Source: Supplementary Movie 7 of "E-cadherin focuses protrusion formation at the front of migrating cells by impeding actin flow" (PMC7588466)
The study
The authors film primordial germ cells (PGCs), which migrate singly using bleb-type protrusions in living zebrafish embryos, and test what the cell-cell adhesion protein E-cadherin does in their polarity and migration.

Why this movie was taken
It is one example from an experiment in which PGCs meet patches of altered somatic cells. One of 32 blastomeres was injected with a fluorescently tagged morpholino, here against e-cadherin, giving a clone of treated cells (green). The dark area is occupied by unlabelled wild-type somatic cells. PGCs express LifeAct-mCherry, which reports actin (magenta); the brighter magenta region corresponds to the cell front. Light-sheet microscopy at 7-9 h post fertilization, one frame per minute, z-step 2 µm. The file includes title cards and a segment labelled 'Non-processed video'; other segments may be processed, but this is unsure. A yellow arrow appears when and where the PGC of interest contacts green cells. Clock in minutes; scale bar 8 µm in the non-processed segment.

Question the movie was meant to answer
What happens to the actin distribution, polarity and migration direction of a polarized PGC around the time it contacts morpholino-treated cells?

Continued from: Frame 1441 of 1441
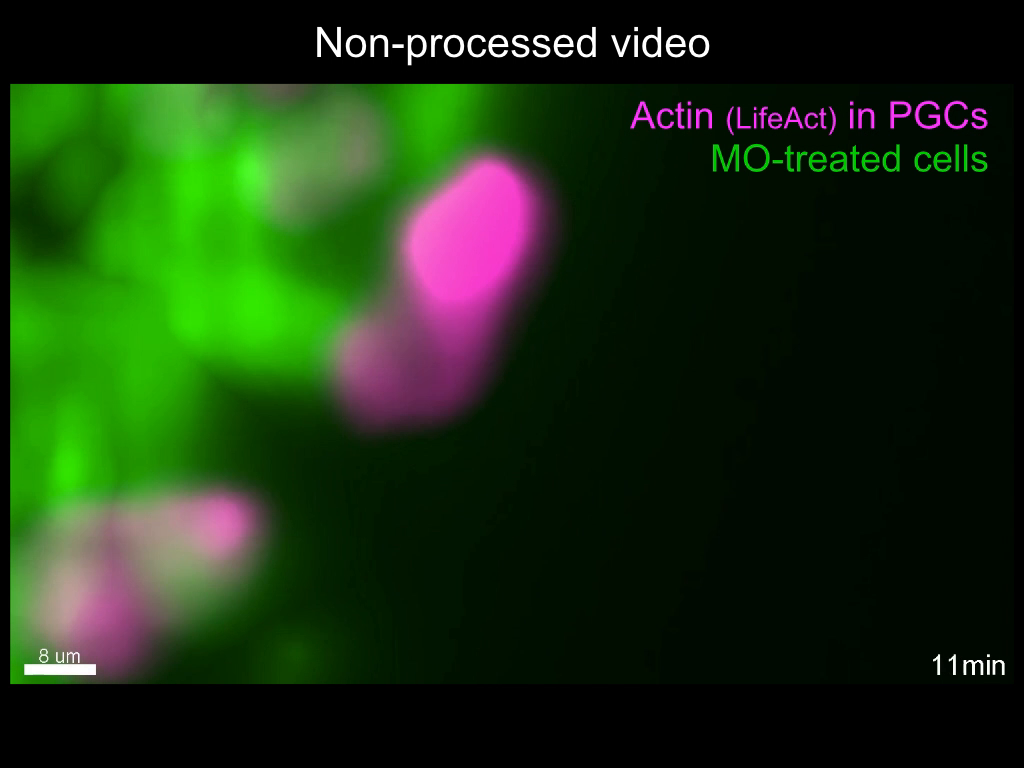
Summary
Zebrafish PGCs migrate singly. In other work, actin flowing back from a blebbing front pulls the cell along through E-cadherin contacts with its neighbours, and E-cadherin limits that flow, keeping the front focused (PMC8260996). Here LifeAct marks a PGC already polarized at 0 min, with an actin-rich front and a dim rear among wild-type cells. By 2 min its front advances and a dim shoulder, perhaps a young bleb, grows toward the clone.

At 3 min the shoulder touches the nearest morpholino-treated cell; the turned views make true contact likely, though blur leaves a few micrometres of doubt. By 4 min the shoulder gains LifeAct while the main strong zone shrinks by nearly half; the shoulder then weakens from 5 min. The front is smallest, a cap of about 60 µm², at 6-7 min, when the cell stalls. The body then steps 4-5 µm by 8 min and the front regrows to 100-120 µm². Overall the front advances about 17 µm from 4 to 11 min along the clone's border. At 11 min it stretches forward again while the rear remains beside the treated cell. Wild-type neighbours probably still supplied grip.

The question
Around contact, this PGC keeps its polarity: LifeAct stays concentrated at one dominant front, which shrinks for a few minutes but neither disperses nor is replaced, and the touching shoulder brightens only briefly. Its heading stays broadly the same, with a transient bend near 9-10 min and no reversal. Frames 217-475 and 1069-1168 show polarity before and at contact; 901-1024 and 1435-1441 show it afterward, in processed and unprocessed data.

The paper's other two examples show what a reaction looks like. In Supplementary Movie 8 the front at the contact dissolves within about 2 min, actin gathers on the opposite side and the PGC moves away; in Movie 9 the actin cap disperses within about a minute. Turning away from E-cadherin-poor clones is attributed to skewed actin flow (PMC10110502), so this cell is an exception to that response.

The movie answers clearly for this cell that no lasting reaction occurred, but only partly answers what E-cadherin loss does. Contact was limited, its timing is approximate, the front signal is saturated, E-cadherin was not imaged, there is no control clone, and one cell cannot give frequencies.

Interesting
1. The touching shoulder gains LifeAct at 4 min as the main front shrinks, then fades. The established front may outcompete side protrusions, or weak grip may fail to stabilize this one. The sequence is fairly certain, the cause is not. Compare shoulders touching control and treated cells, using unsaturated LifeAct and a membrane marker.

2. The PGC moves in steps, and its longest stall, at 6-7 min, coincides with its smallest actin-rich zone. This could be an ordinary cycle of front assembly and rear contraction, or a partial reaction to contact that recovers. Confidence in the timing is moderate with one-minute sampling; growth of the zone before contact is less reliable because other PGCs brighten too. Image every few seconds with a myosin reporter, beside control clones.

3. At 11 min the rear still lies beside the treated cell while the front stretches ahead, leaving the cell about 6 µm longer than at 4 min. Residual adhesion or tissue crowding could hold it; chance is possible, so confidence is low. Image E-cadherin at the contact, cut the rear contact with a laser to look for recoil, and compare control clones.

